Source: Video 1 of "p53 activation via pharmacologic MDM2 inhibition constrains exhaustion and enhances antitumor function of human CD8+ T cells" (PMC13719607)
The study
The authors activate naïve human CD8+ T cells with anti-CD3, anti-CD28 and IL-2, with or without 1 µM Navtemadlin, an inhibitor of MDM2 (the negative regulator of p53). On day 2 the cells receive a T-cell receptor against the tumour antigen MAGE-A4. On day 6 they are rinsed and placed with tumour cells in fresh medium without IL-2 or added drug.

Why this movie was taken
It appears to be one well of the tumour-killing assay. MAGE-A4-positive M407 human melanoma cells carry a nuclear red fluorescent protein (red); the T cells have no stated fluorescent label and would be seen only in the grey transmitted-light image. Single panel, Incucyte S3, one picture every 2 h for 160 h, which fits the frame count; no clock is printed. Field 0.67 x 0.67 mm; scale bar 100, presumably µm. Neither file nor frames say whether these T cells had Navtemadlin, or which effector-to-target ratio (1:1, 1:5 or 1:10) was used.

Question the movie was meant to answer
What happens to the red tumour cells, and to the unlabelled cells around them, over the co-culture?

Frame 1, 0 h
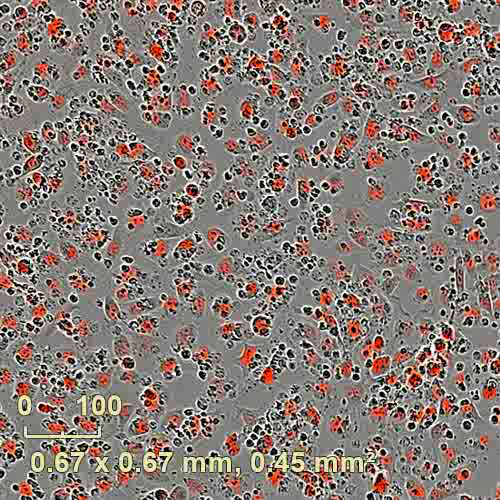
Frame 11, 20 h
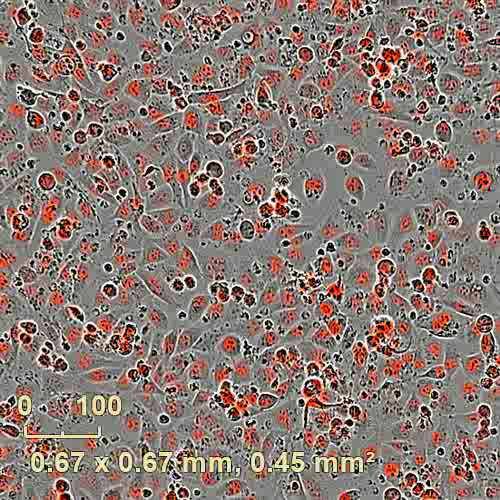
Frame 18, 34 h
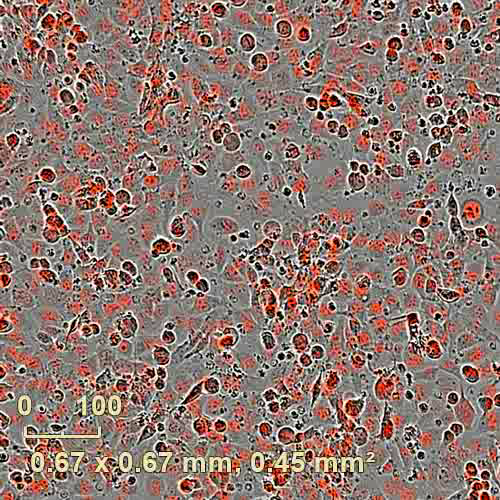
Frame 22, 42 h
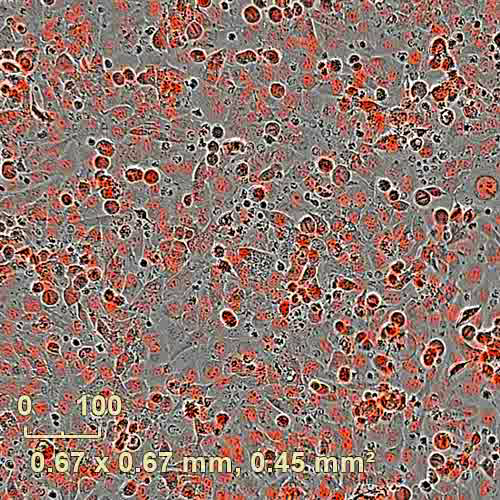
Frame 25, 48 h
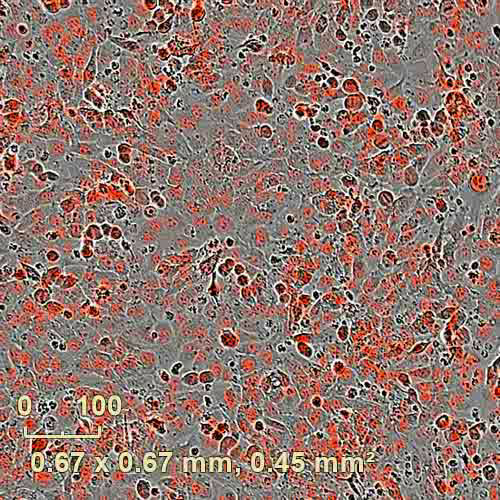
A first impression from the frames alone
Small unlabelled cells crash early, stay sparse for days, then rebound without added IL-2. Seen: rosette-forming small cells are dense at 0 h, about a third fewer by 20 h, sparse at about 42-64 h, rise from about 76-80 h and cover nearly the whole field by 116 h. Known: T cells taken off IL-2 can die, and antigen can drive division and self-made IL-2. Inference: a small surviving subset may expand on the enlarged tumour, so early survival of a few cells, not the starting dose, could set when control begins. In the paper's other movie, per the notes, the rise came at about 24-40 h, so the lag may vary between wells. T cells hidden under or flattened among tumour cells are the main alternative.

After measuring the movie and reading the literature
Killer T cells thin out, then rebound
In one dish of human melanoma cells mixed with cancer-targeting T cells and no added growth factor, the visible T cells fell to a quarter to a half of their starting number by about 40 hours while the tumour grew, then recovered as it shrank; a second dish probably dipped early too, but recovered days sooner.

What cannot be tested comes first: nothing in these movies reports T-cell death, division, antigen dependence, clonality or self-made IL-2, and there is no T-cell-free well. What can be tested is how many small unlabelled cells are visible.

In Video 1 they do thin out and return. Blind counting of shuffled tiles gave 104 cells at 0 h and 25 at 42 h over eight tiles each, in two separate sessions that agree. An automatic count falls from about 925 to 532 at 40 h, regains its start at 86 h and reaches about 1425 at 160 h. All 16 blocks of the field fall and all 16 rise. The red tumour area triples to a peak at 64 h and then shrinks back.

The depth of the trough is less secure than the fall. By 42-64 h tumour cells cover much of the field. Test cells pasted on top were found almost always, so exposed cells are not lost, but cells underneath would be. Counted on red-free ground only, the dip is 26%, at 18 h, with recovery from there. The early loss is therefore real; the long trough is partly cover. By the automatic count the rise begins nearer 50-60 h than the reader's 76-80 h.

Video 2 starts alike and controls its tumour by about 40 h. By hand it also loses about half its visible T cells by 20 h (65 to 34), then recovers to 45 at 42 h and 64 at 60 h; the automatic count shows only a 9% dip. The methods disagree on the early loss but agree that Video 2 escapes the long trough. If the hand count is right, early survival did not decide which well controlled its tumour sooner; the restart did. The paper's text suggests Video 2 had Navtemadlin and Video 1 did not, but neither is labelled.

The reader's mechanism is partly supported. Human CD8 effectors die after IL-2 washout (PMC5447130), and the paper's own restimulation without IL-2 ends above the seeded number, more so with drug (Fig. S4C). Both halves are thus expected. A small surviving subset is not required: 24-58% of the visible start remains, and recovery is under two net doublings by the automatic count.

The paper reports tumour confluence and endpoint T-cell numbers. I found no T-cell time course in the passages and four supplement pages seen; Figure 4 could not be opened. Transient tumour growth before control is predicted by predator-prey models. What is left as new is the time course itself, in one field per well. Labelled T cells with viability and division dyes, in replicate wells of known treatment, would settle whether loss or restart sets the delay.

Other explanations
1. T cells hidden, flattened or tinted red under and among tumour cells: about 25% as main cause of the 40-64 h trough, near certain as a contributor. For: red area triples and density on red-free ground dips less and recovers sooner. Against as cause of the early fall: by 18-20 h red area is only about 0.07-0.09, and hand counts are already down 43%. The implant test rules out loss of exposed bright cells only. 2. Movement out of field or clumping: about 10%. For: one field per well; clumps are hard to count, which may lower hand counts. Against: 16 of 16 blocks fall. 3. Late small cells are tumour debris: about 5%. Against: regular non-red ringed cells, like those in Video 2. 4. Focus or display artefact: under 5% for Video 1. Video 2 has an abrupt detector step at 36-38 h, no cut or gross refocus seen, cause undetermined, so its detector rise is less secure. 5. Restimulation-induced death rather than cytokine withdrawal: not separable, about even; abstracts only.

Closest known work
Nearest: PMC5447130 (opened in passages): human CD8 effectors washed out of IL-2 die over 48-72 h; same early loss; no tumour, no rebound. PMC13719607 (opened, source): tumour curves and endpoint T-cell gain without IL-2; no T-cell time course. PMC7014796 (opened in passages): predator-prey CAR-T model predicts transient tumour growth before response when starting T cells are too few; T-cell dynamics not directly measured. PMC12341985 (opened in passages): CAR-T expansion then contraction, the opposite order; about 18 h activation before CD8 division. PMC13042253 (opened in passages): repeated stimulation expands TCR-T cells; no dip. PMC13004874, PMC2529272, PMC8046753: abstract openings only, restimulation-induced death. Left as new: only the measured dip-and-rebound time course in this co-culture, in one field per well.

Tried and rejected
My first draft said Video 2 barely dips and that the drug might act by preventing early loss; the added blind count of Video 2 (65 to 34 by 20 h) went against it, so it is withdrawn. Ring-template detector: too slow, early times only, same early fall. Multi-scale count: few strict objects, noisy, same dip and rise in Video 1 (97, 29, 149 at 0, 40, 160 h), no dip at 20 h in Video 2 (83 to 81), and its size readout could not follow cell growth. Dark bodies of all colours: inflated by tumour texture, dip only about 20% and recovery by about 64 h in Video 1. Tracking not attempted at 2 h per frame. No division time claimed.

